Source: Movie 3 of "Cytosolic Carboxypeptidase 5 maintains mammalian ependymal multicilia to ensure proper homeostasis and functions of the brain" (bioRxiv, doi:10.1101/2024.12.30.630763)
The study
The authors examine what CCP5, encoded by Agbl5, does in the multiciliated ependymal cells lining the brain ventricles. CCP5 removes branch-point glutamates from modified proteins such as tubulin. They made a mouse allele, Agbl5 M1, in which the region from the start codon to intron 8 (N-domain and part of the carboxypeptidase domain) is replaced by a tdTomato reporter.

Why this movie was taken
It is part of a high-speed imaging comparison of ciliary beating in adult wild-type and mutant mice. It shows a freshly dissected whole-mount of the lateral ventricle from an Agbl5 M1/M1 homozygote at postnatal day 45; a separate movie shows wild-type at the same age. Single grey panel: SiR-tubulin, a live dye for microtubules, used to label the cilia. Spinning-disk microscope, 60x objective, 37 °C, 5 ms exposure, 100 frames per second; 50 frames, printed clock 0 to 490 ms. Scale bar 10 µm.

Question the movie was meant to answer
Do the cilia on these mutant cells move, and if so, how and in what directions, within a cluster and between clusters?

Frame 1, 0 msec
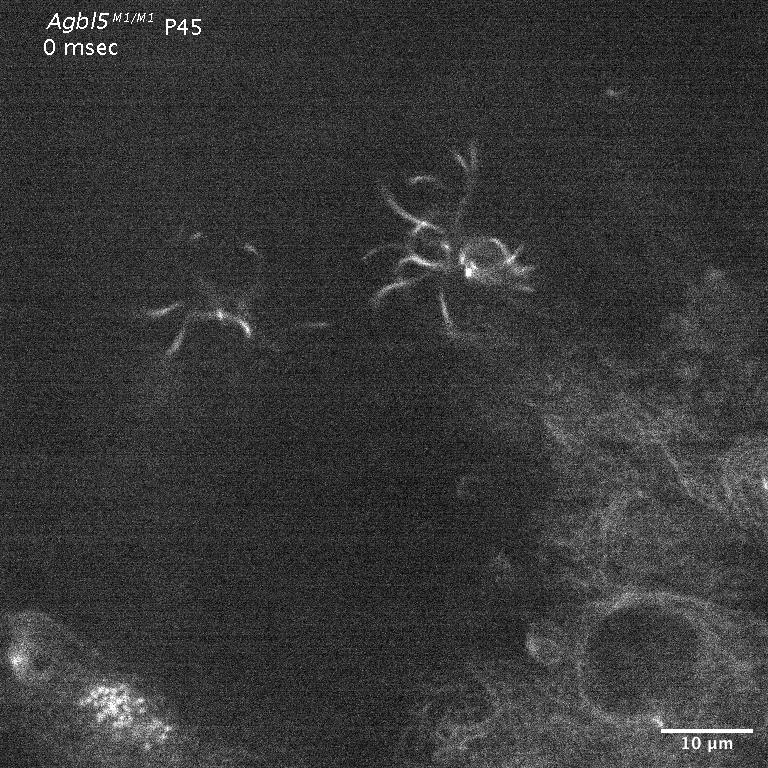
Multiciliated ependymal cells line the lateral ventricle, each carrying a tuft of motile cilia on its apical surface. In each cilium, dynein arms slide the doublet microtubules of a 9+2 axoneme to produce bending. In healthy ependyma, the basal bodies of a tuft are oriented alike and neighbouring cells are aligned through planar polarity, so strokes share a direction and move cerebrospinal fluid. Glutamate side chains on axonemal tubulin tune dynein activity. CCP5 removes the branch-point glutamate, so its loss probably leaves the axonemes over-glutamylated; the movie tests whether such cilia beat, and whether they do so together.

These mutant cells have built cilia containing microtubules: SiR-tubulin marks slender, curved axonemes, several at least 5–7 µm long within the optical section. Two tufts are in focus, and in both the cilia splay outward in many directions, the fuller one almost like a star, rather than leaning one way. This suggests poor alignment, but a still cannot separate misorientation from cilia caught at different beat phases, or show whether any move. The few cilia visible may reflect the thin section as much as real loss. Elsewhere the dye shows cytoplasmic microtubules around a probable nucleus, and a patch of puncta that may be basal bodies or cilia seen end-on.

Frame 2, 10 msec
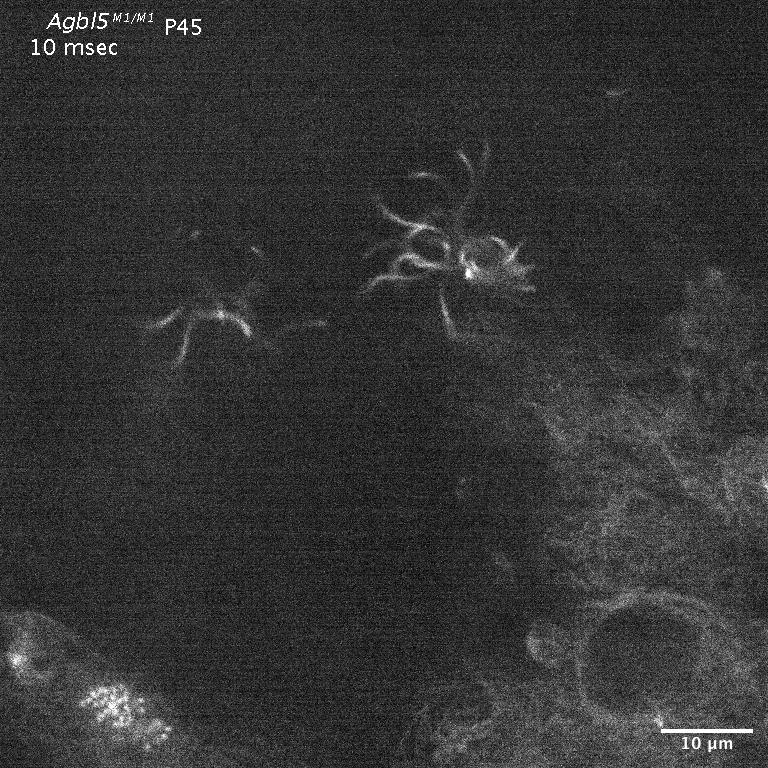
The mutant ependymal cilia are motile. Within 10 ms, the free ends of several cilia in both tufts swing about 1–2 µm, or 100–200 µm/s, while their inner parts shift much less. Tips that fast over nearly fixed roots are best explained by dynein-driven sliding converted into bending, so losing CCP5 function has not abolished force generation in these axonemes.

The movement is not shared. On the side of the fuller tuft facing the sparser one, two neighbouring cilia bring their tips toward each other. The long cilia at its far edge sweep sideways, while another stays almost still. In the sparser tuft, two cilia swing the same way around its centre while the arched one beside them barely changes. Tissue drift or simple fluid flow would not move neighbours in opposing directions. Misoriented basal bodies could explain this, but so could cilia caught in opposite halves of their strokes; one interval cannot separate the two. The puncta remain in place.

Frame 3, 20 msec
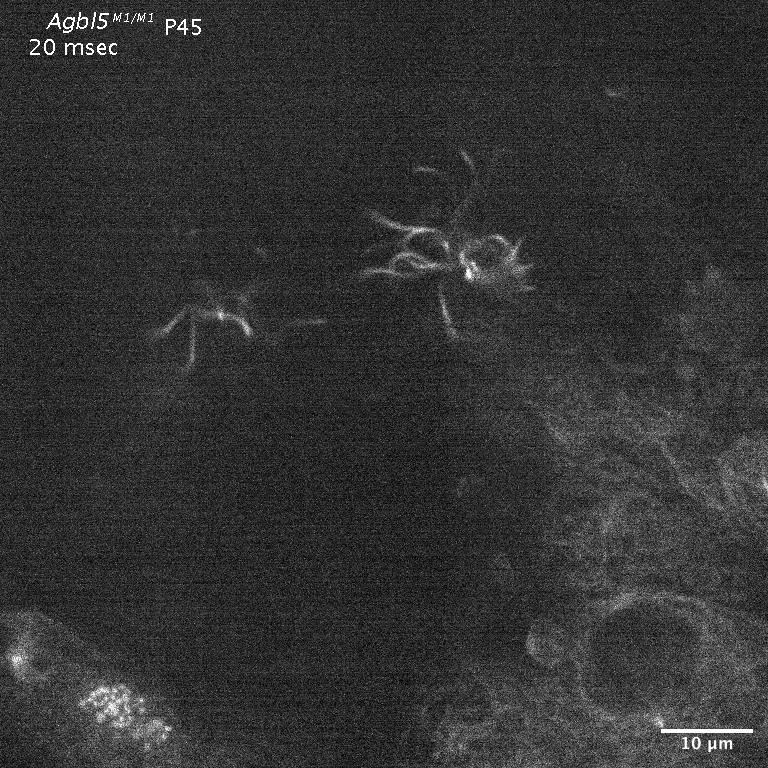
The moving mutant cilia carry on the strokes they had already begun. In the fuller tuft, the two cilia facing the sparser tuft close further, their tips going from about 10 to 7 µm apart. Their curved outer parts straighten while the looped inner parts barely move, as expected if dynein activity is shifting along the axoneme and releasing a distal bend; passive recoil could contribute.

In the sparser tuft, the two swinging cilia turn the same way around its centre again, their tips advancing just over 1 µm. With no reversal so far, these sweeps probably last at least 20 ms.

The arched cilium there and the one extending from the opposite side of the fuller tuft hardly move. They could be pausing, impaired, or bending through the focal plane. One long far-edge cilium fades, probably by leaving that plane. Sustained convergence strengthens the case against drift, but only a return stroke can separate phase differences from misaligned beat axes.

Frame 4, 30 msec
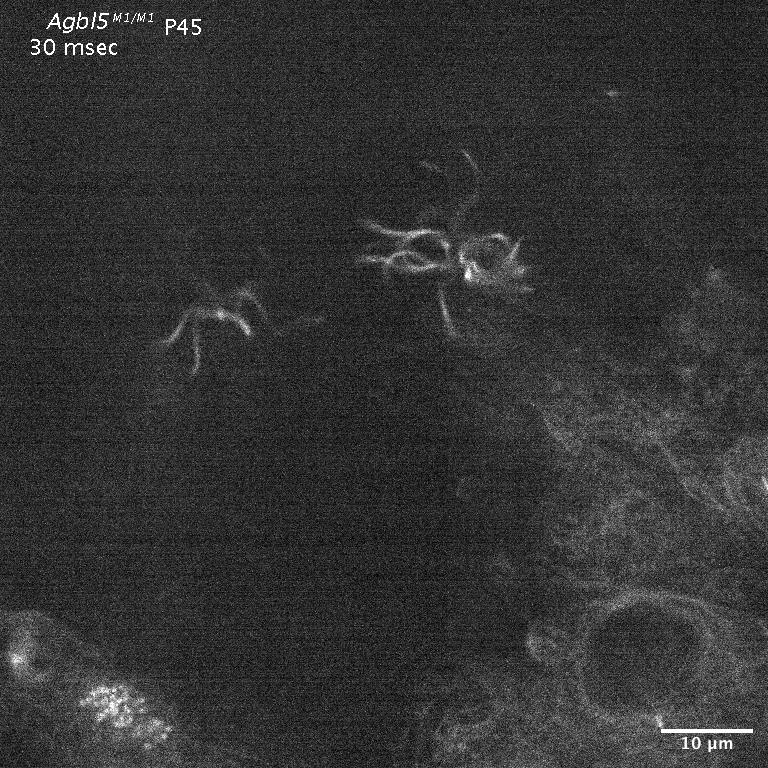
The mutant cilia are still in the same sweeps after 30 ms. In the fuller tuft, the two tips facing the sparser tuft close from about 7 to 4 µm apart, each moving 1.5–2 µm with no sign of slowing. In the sparser tuft, the two swinging cilia again turn the same way, their tips advancing about 1 µm. If stroke and return take similar times, a full beat would exceed 60 ms, but many cilia have unequal strokes, so frequency remains open.

Neighbours also diverge at very close range. The loop beneath the lower converging tip now looks like a second, hooked cilium crossing the first, its end shifting slightly the opposite way, although their overlap makes the tracing uncertain.

The arched cilium and the one on the fuller tuft's opposite side remain nearly still, making a brief pause less likely than before. Behind the arched cilium, another curved axoneme becomes clearer, probably by bending into the focal plane, so some beating occurs out of view.

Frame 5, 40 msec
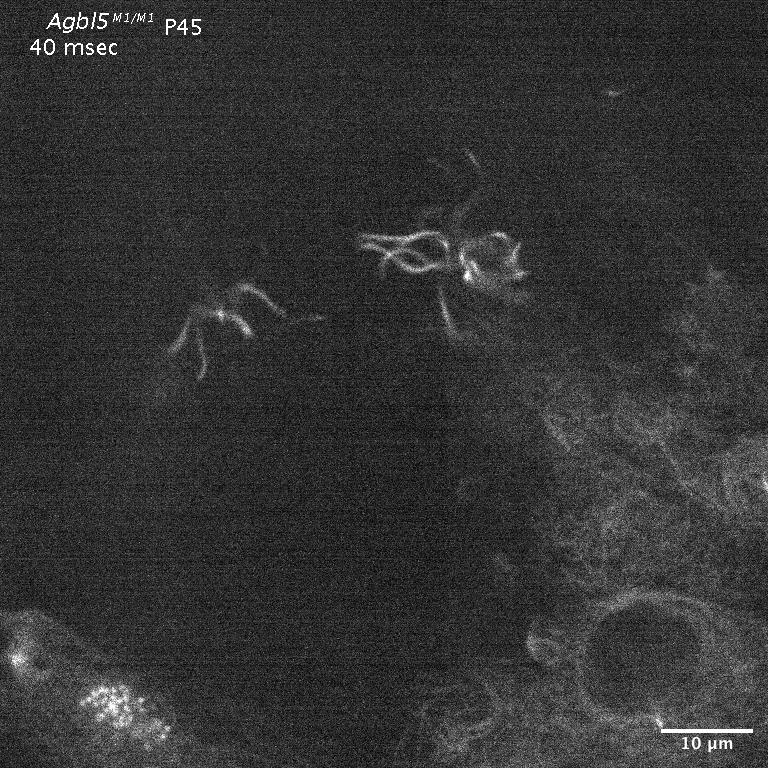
The mutant cilia are still in their first sweeps at 40 ms, and none has clearly reversed. In the fuller tuft, the two cilia facing the sparser tuft have nearly met. Their tips go from about 4 to 1 µm apart, and each moves roughly 1.5 µm, so any slowing is slight. Their near mirror-image curves suggest that each axoneme is running its own bend; drag between them may matter now that they are so close. The crossing strand separates more clearly, supporting the idea of a second, hooked cilium whose end lies away from the closing pair.

In the sparser tuft, the two swinging cilia again turn the same way, by about 1 µm, so neighbours can move together even though the tuft as a whole does not. The axoneme behind the arched cilium sharpens and looks straighter, probably by swinging into focus. The arched cilium and the fuller tuft's opposite-side cilium stay put, so beating within each tuft remains uneven.

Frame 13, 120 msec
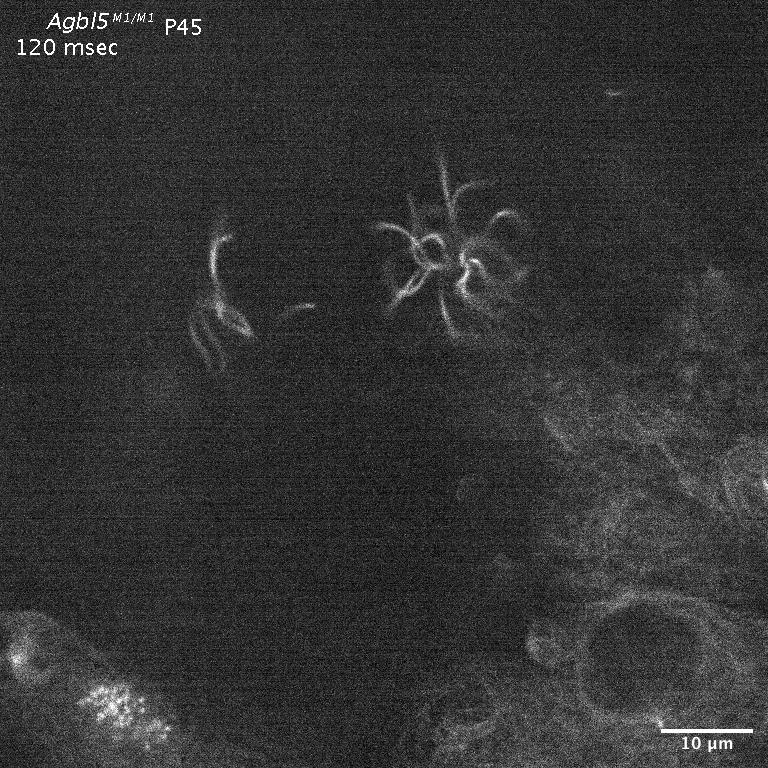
The mutant cilia are still beating at 120 ms, and both tufts have rearranged while the puncta and cell body stay in place. In the fuller tuft, the lower converging cilium did not recoil. After meeting its partner at about 50 ms it crossed it and kept going, its tip travelling another 7 µm or so by 120 ms (about 100 µm/s). One sweep can therefore outlast 100 ms, and drag between the two was too weak to stop it. Another shaft emerges from the crossing and swings the opposite way, perhaps the partner continuing its own stroke. A far-edge cilium straightens beside one curving the other way, so the splay recurs.

In the sparser tuft, one swinging cilium passes where its neighbour had been about 40 ms earlier, so the two share a path with a lag; by 120 ms they lie parallel. On the side facing the fuller tuft, a hooked cilium swings up to join two others in an upright bundle, its shape suggesting a recovery stroke. The arch persists as one side of a narrow loop, its outer end fixed, so that end may be a base rather than a tip. The fuller tuft's opposite-side cilium has not moved measurably and may be stalled.

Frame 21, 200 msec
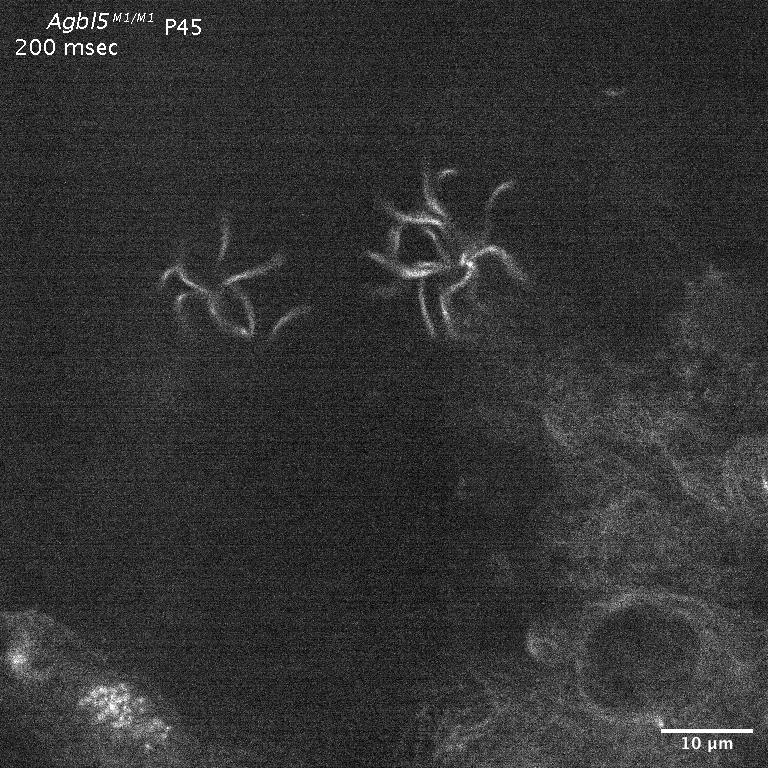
The mutant cilia beat reciprocally: return strokes are now visible. In the sparser tuft, the two cilia that had swept along the side away from the fuller tuft reverse one after the other, about 40–50 ms apart, curling strongly as they come back. The curl resembles a recovery stroke, and the lag shows that neighbours can follow one path out of phase. In the fuller tuft, a hooked cilium facing the sparser tuft also turns back at about 150 ms.

Over the last 40 ms, the sparser tuft's upright bundle splits. The cilium nearest the fuller tuft swings toward it, fairly straight, its tip travelling 6–7 µm (roughly 160 µm/s), while a far-side shaft moves the opposite way, leaving a five-armed star. Misaligned beat axes or phase differences could each produce this.

In the fuller tuft, strands that formed a near-closed ring open into a wider polygon. A cilium beneath them sweeps until it lies almost parallel to the opposite-side cilium, but that neighbour still has not moved, so the parallel posture is not shared beating. Motile and immotile axonemes thus sit in one tuft. The short segment between the tufts barely moves, and the puncta stay put, ruling out tissue drift.

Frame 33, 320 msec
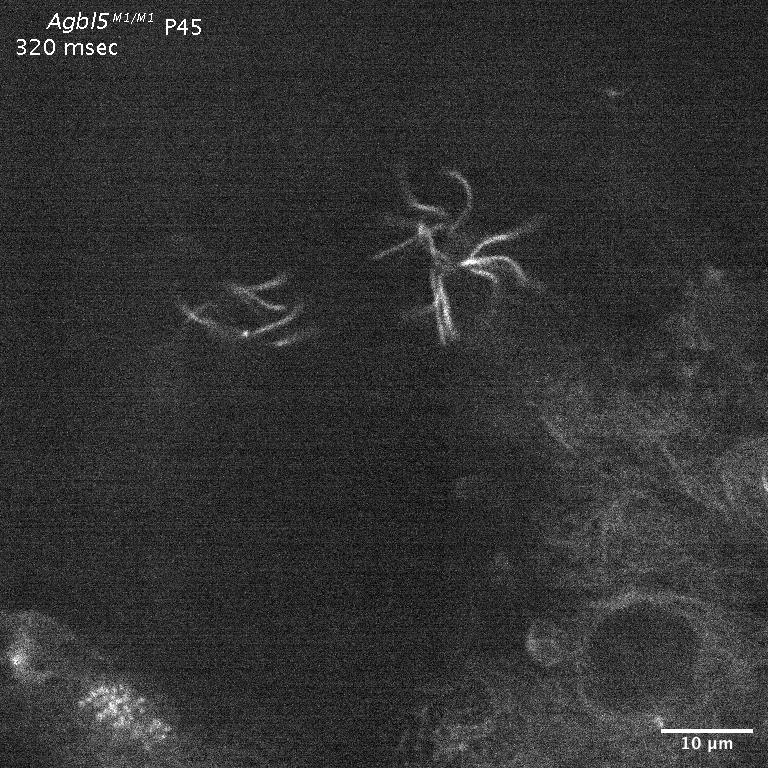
The mutant ependymal cells sustain their beat, and cilia on one side of the sparser tuft now follow one another. On the side facing the fuller tuft, the cilium that swung down first is followed over the same arc by three more, staggered by a few tens of milliseconds, as in a loose metachronal sequence. Over the last 40 ms the three later tips travel about 3–5 µm (80–125 µm/s), while a short one beside them hardly moves. The opposing cilium from the fuller tuft sweeps its tip about 3 µm to the same side, even though the two tufts' cilia point toward each other. Tip motion can therefore agree while the sense of rotation does not, which is what a shared stroke direction would look like from opposite sides of a tuft.

Elsewhere in the fuller tuft, a hooked cilium uncurls outward and an arched axoneme scarcely shifts. An adjacent group gathers from a fan into a near-parallel bundle, but it collects around the axoneme that has stayed immobile, so coupling through the fluid need not explain it. Coordination here is patchy rather than absent, and phase differences may account for much of the apparent opposition.

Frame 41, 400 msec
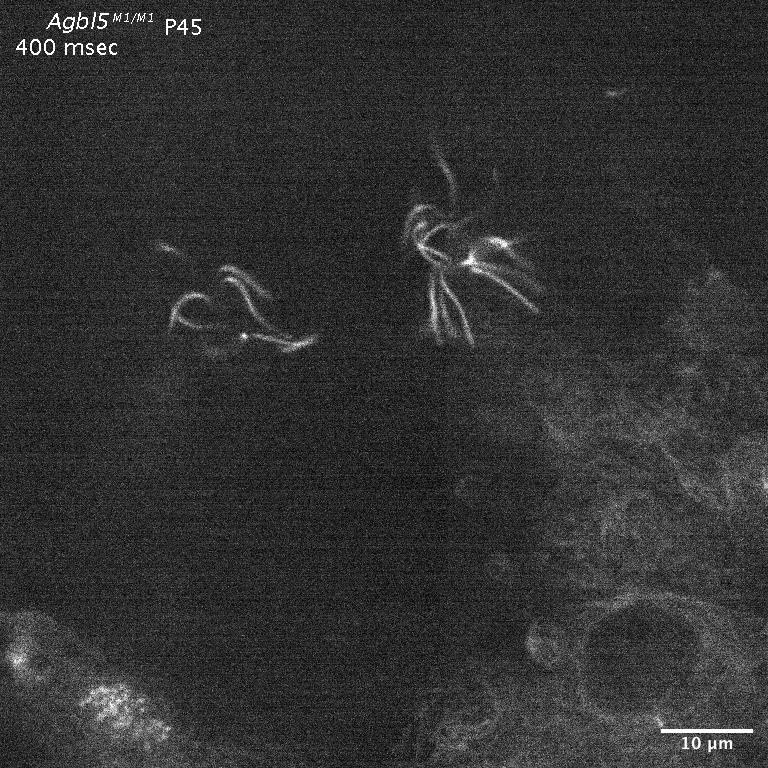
The mutant cilia keep bending strongly, and several now reach the end of a sweep. In the sparser tuft, the neighbouring pair on the side facing the fuller tuft finishes its downstroke together at about 360–370 ms, then reverses and separates into matching arches by 400 ms. This near-simultaneous turn shows that close neighbours can share timing as well as waveform, and the arched return resembles a recovery stroke. A third cilium just below them continues its sweep, and a far-side cilium curls into a loop, so agreement stays local.

In the fuller tuft, the near-parallel bundle reopens into a fan about 4 µm across. One shaft has carried on past the immobile axoneme and stopped beyond it; another, which had rested beside that axoneme since about 220 ms, only now starts back the way it came. The straight cilium facing the sparser tuft gives way to a tight hook, while an axoneme on the opposite side of the same tuft extends nearly straight, so the tuft holds different phases at once.

The bright spot at the end of one sparser-tuft cilium stays fixed while the shaft swings, so it probably marks its base or a steep segment near it.

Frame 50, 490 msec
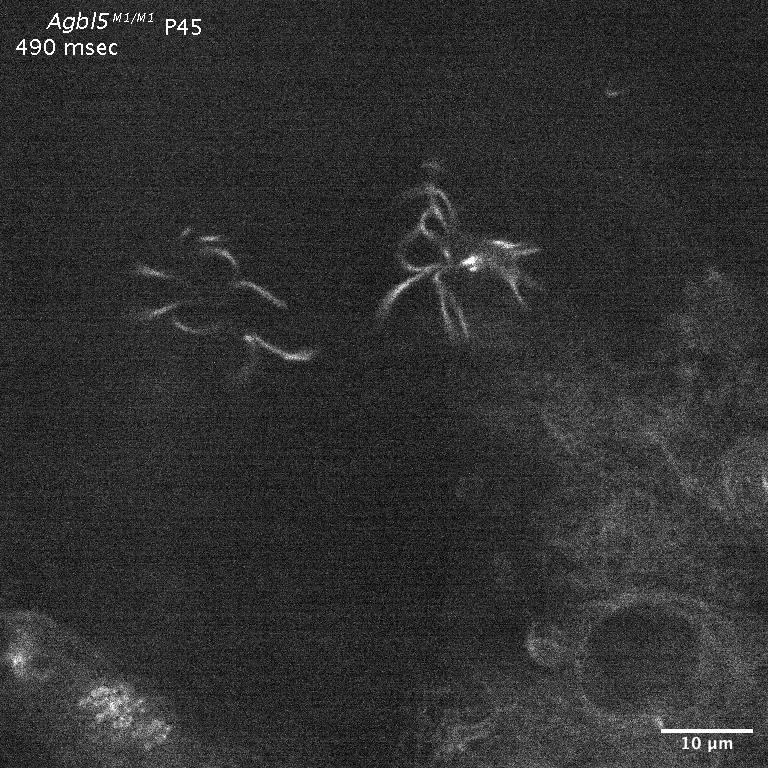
The mutant cilia still beat at 490 ms, and some are coming back to where they began. In the sparser tuft, a far-side cilium pointing away from the fuller tuft sweeps down to the position one held at 0 ms, its tip moving about 3–4 µm in the last 40 ms. A hooked cilium facing the fuller tuft swings up through focus, as one did at 40–50 ms. A full beat therefore probably takes about half a second, although cilia that leave focus cannot be matched with certainty.

These cilia now turn in the same rotational sense, so their tips travel in different directions. That need not mean a fixed pinwheel: between about 160 and 370 ms cilia on the side facing the fuller tuft turned the other way, when they were straighter. The present opposition may be one side in its effective stroke while the other recovers.

In the fuller tuft, a far-edge cilium curls over and a lower one sweeps on with its return, both tips moving toward the sparser tuft but with opposite rotations. The immobile axoneme has kept its position throughout.

Motility thus survives in many of these mutant cilia, but it is slow and poorly synchronised; misaligned axes remain possible, since basal-body polarity is not visible.

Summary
Multiciliated ependymal cells move cerebrospinal fluid by bending many 9+2 axonemes in a shared direction and rhythm. Dynein drives that bending, and tubulin glutamylation is known to tune it. In this Agbl5 M1/M1 ependyma, most SiR-tubulin-labelled axonemes in the two tufts move throughout, but one in the fuller tuft never does. From 0 to 50 ms, two fuller-tuft neighbours converge, then one crosses the other and keeps sweeping past 120 ms, while two sparser-tuft cilia turn together about 40 ms apart. Between 120 and 250 ms those two return in strong curls, one after the other, as cilia facing the fuller tuft begin straighter sweeps. By 320 ms, several of these have followed each other over the same arc; from about 370 ms a pair of them turns back. By 490 ms, cilia on both sides of the sparser tuft are near positions seen at 0–50 ms. These mutant cilia thus complete reciprocal beats slowly and out of step. Nearby puncta stay put, so tissue drift is not responsible.

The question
Largely answered for these two tufts. The cilia move, with tip speeds of about 80–160 µm/s, but a full beat probably takes about half a second (roughly 2 Hz). In the companion wild-type movie, densely packed tufts return to the same pose about every 40 ms (roughly 25 Hz), leaning alike across cells. In a second mutant movie, most cilia scarcely move. Within each cluster here, cilia move in several directions at once. Much of this opposition is phase: straighter sweeps on facing sides of the two tufts carry tips to the same side (160–370 ms), while neighbours recover the other way. Misaligned beat axes may add to it. Between the clusters, tips sometimes agree, as at 320 ms, but without steady synchrony. Effective-stroke angle, basal-body orientation and fluid flow are not resolved. The comparison supports slower, asynchronous beating with CCP5 loss, but one field per movie cannot give its frequency across the tissue.

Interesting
1. Beating is about tenfold slower than in the wild-type movie, and rat ependymal cilia reach about 36 Hz at 37 °C (PMC3555703). Dissection or dye alone is an unlikely cause, since wild-type cilia beat fast with similar imaging. Yet Chlamydomonas lacking CCP5 beats faster than normal (PMC13279043), so slowing may reflect degenerating or damaged axonemes as much as altered dynein tuning. High confidence in slowing, low in cause. Test with longer recordings, and axoneme electron microscopy.

2. Straighter sweeps on both sides of the sparser tuft go the same way and curled ones return, so its cilia may share a rough stroke direction but have lost synchrony, perhaps because few remain to couple through the fluid. Low to moderate confidence, because stroke type is judged from a projected shape. Test by tracking single cilia in three dimensions and mapping basal feet.

3. One fuller-tuft axoneme stays immobile for 490 ms beside beating neighbours, and a patch of about 25 puncta is equally still. The patch may be basal bodies that kept few cilia, or the ends of immobile cilia. In wild type, similar bright dots come and go with each beat, as expected for moving cilia seen end-on. Low to moderate confidence. Test with z-stacks stained for basal bodies and axonemes.

